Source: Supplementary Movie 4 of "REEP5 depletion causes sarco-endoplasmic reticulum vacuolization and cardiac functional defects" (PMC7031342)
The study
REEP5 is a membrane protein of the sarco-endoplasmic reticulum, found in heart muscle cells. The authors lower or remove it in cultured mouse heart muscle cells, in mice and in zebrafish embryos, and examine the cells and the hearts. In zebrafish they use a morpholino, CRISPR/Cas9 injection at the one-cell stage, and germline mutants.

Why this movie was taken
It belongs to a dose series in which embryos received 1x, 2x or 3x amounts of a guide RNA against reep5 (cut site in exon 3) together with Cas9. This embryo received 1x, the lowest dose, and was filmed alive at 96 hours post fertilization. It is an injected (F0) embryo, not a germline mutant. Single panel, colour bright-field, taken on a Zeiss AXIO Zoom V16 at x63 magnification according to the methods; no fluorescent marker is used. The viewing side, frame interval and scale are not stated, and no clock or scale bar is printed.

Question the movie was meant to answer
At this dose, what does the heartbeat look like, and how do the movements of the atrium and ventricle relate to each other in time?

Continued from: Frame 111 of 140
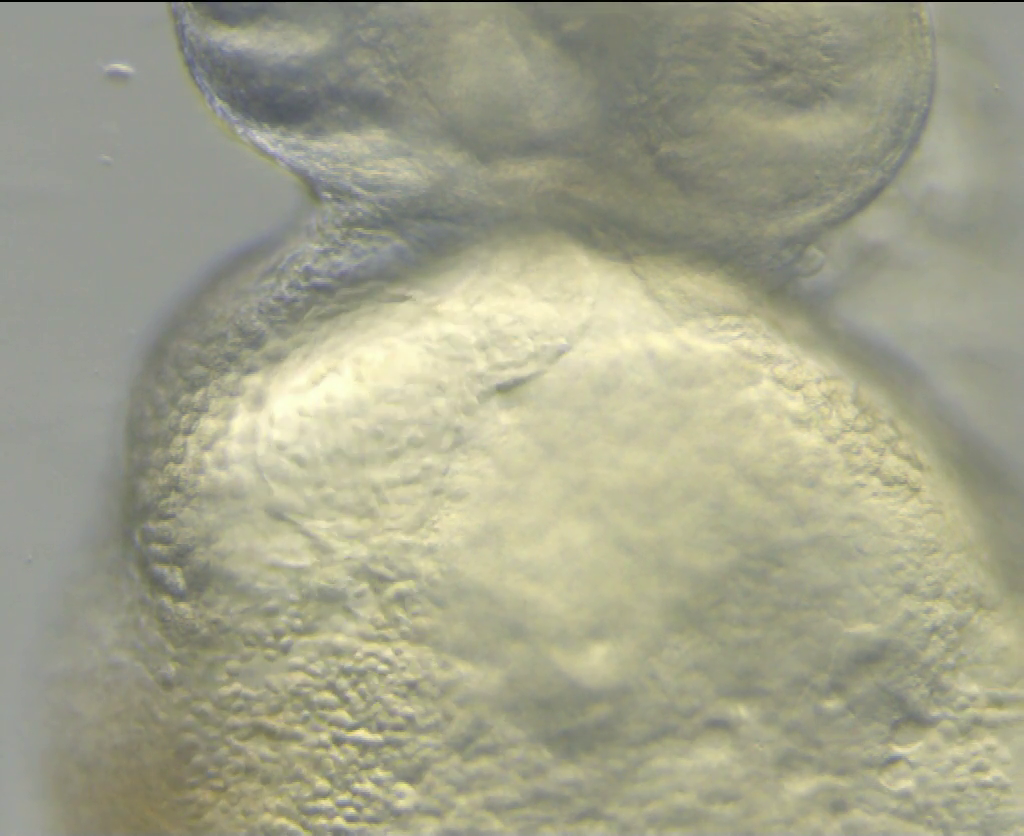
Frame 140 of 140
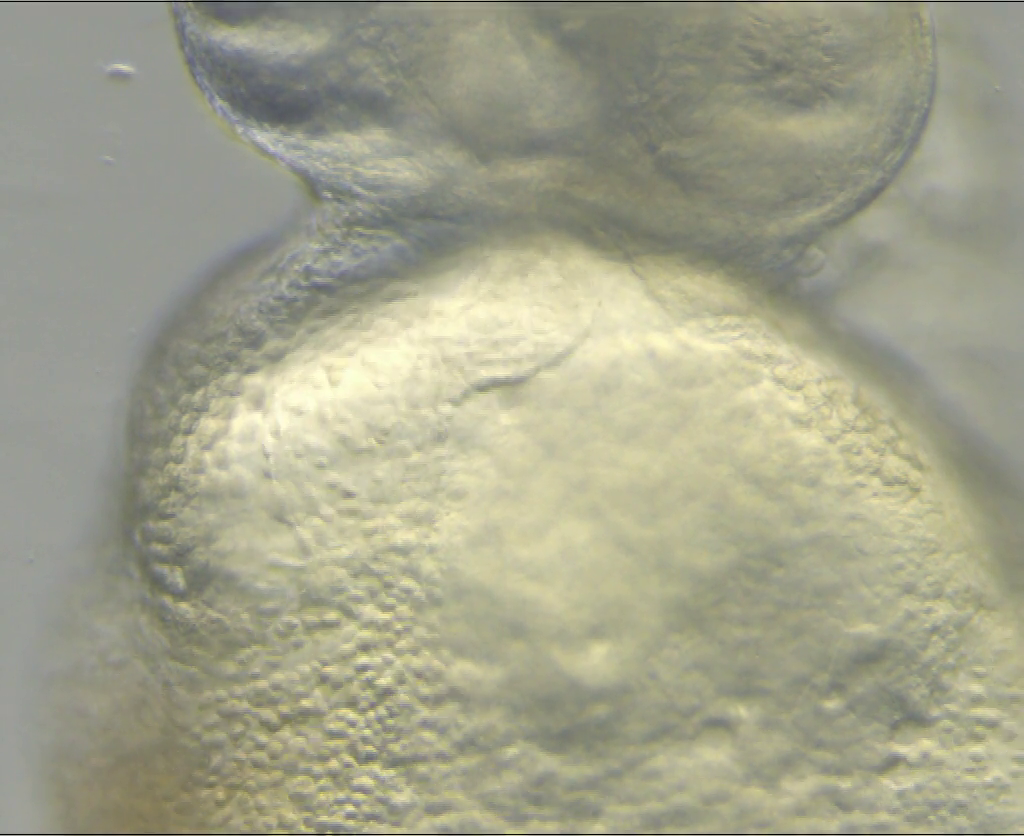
The heart ends the movie with the same one-to-one beat, stopping as the atrium, probably, is still filling and the ventricle is late in its narrowing phase. This is about three frames earlier in the cycle than the previous note's frame, so the less distinct atrial wall now reflects phase rather than decline. In the cycle just completed, about eleven frames long, the atrium becomes smooth and rounded, its wall retreats within about two frames as the ventricular edge lengthens and creases, and the ventricle then narrows more slowly while rounded cells reappear in the atrium.

At this lowest guide dose, all of about thirteen beats show alternating chambers, one every 10.8 frames with almost no variation, and no visible block or loss of rhythm. Pacemaking, conduction and calcium cycling are probably adequate for this, perhaps because editing is mosaic or partial, or because REEP5 loss affects force before timing. Weak pumping remains likely: the bulge, absent in the study's control embryos, persists, and in a companion movie of a 1x-injected embryo trunk blood cells creep forward in small pulses while those of the control beside it stream too fast to follow. Whether that applies to this individual is unknown. Without a clock or protein measurement, rate, output and REEP5's contribution cannot be judged.

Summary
The four-day heart works as two pumps in series. Pacemaker cells normally excite the atrium, conduction slows at the atrioventricular canal, and the ventricle follows; sarcoplasmic reticulum calcium cycling helps both chambers contract and relax. In this 1x-guide embryo, the probable atrium is full by about frame 3 and starts to contract by frame 4, when the probable ventricle is already beginning to widen; the atrial wall has withdrawn by frame 6 with the ventricle near its broadest. The ventricle narrows through frames 9 to 12 while the atrium's outer wall bows out and blood cells reappear inside it. The same exchange recurs through the whole movie: about thirteen beats, one every 10.8 frames, with beat-to-beat variation of only about 0.1 frame and no pause or slowing. The broad bulge beneath the head persists and is absent in the study's control embryos, consistent with pericardial fluid. Rhythm is therefore stable, but pumping may still be weak. Time in seconds is unknown, and neither REEP5 loss nor mosaicism was measured here.

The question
The heartbeat is regular, and the chambers alternate: each atrial contraction is followed by one ventricular contraction. Frames 4 to 12 show the order best, with atrial contraction starting (4), atrial emptying with ventricular filling (5 to 6), and ventricular narrowing with atrial refilling (9 to 12). The ventricle widens over about a third of the cycle and narrows over more than half of it, and it starts to narrow three to four frames after the atrium starts to contract. Frames 33, 57, 87, 111 and 140 support the repetition. The movie answers the question mostly: order, coupling and regularity are clear, but chamber identity is inferred, and delay in milliseconds, rate and contraction strength cannot be judged.

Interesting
First, the pooled cells move to and fro with each beat. They drift away from the heart as the atrium fills, jump away at atrial contraction (frames 5 to 6) and return while the ventricle narrows. The return is longer than the retreat: across much of the pool the cells end each beat roughly half a cell's width nearer the heart, after a backward stroke of about a cell's width or more, while nearby skin and yolk stay still. This fits venous blood advancing slowly with substantial reflux, rather than tissue merely tugged by the atrium. Confidence is high for the oscillation, moderate for the slow net advance, low for the cause of the reflux, which a control inflow filmed the same way would test.

Second, the round-cell field looks more crowded at frame 140 than at frame 1, but at matched beat phase its texture rises only by about a tenth, and part of the field's edge loses texture. Venous congestion that grows during the movie is therefore not established. Longer recordings with cell counts would help.

Third, regular rhythm coexists with the bulge, and in a companion movie a 1x-injected embryo has much slower trunk blood flow than the control beside it. Contractile force may thus suffer before conduction, although swelling or reduced flow could also arise outside the heart, and the two chambers lying nearly end to end could reflect incomplete looping or stretching by fluid. Confidence is moderate for reduced pumping at this dose, low for the mechanism. Calcium imaging, ejection measurements and genotyping of the same embryo, with Cas9-only controls and cardiomyocyte-specific rescue, would separate these.

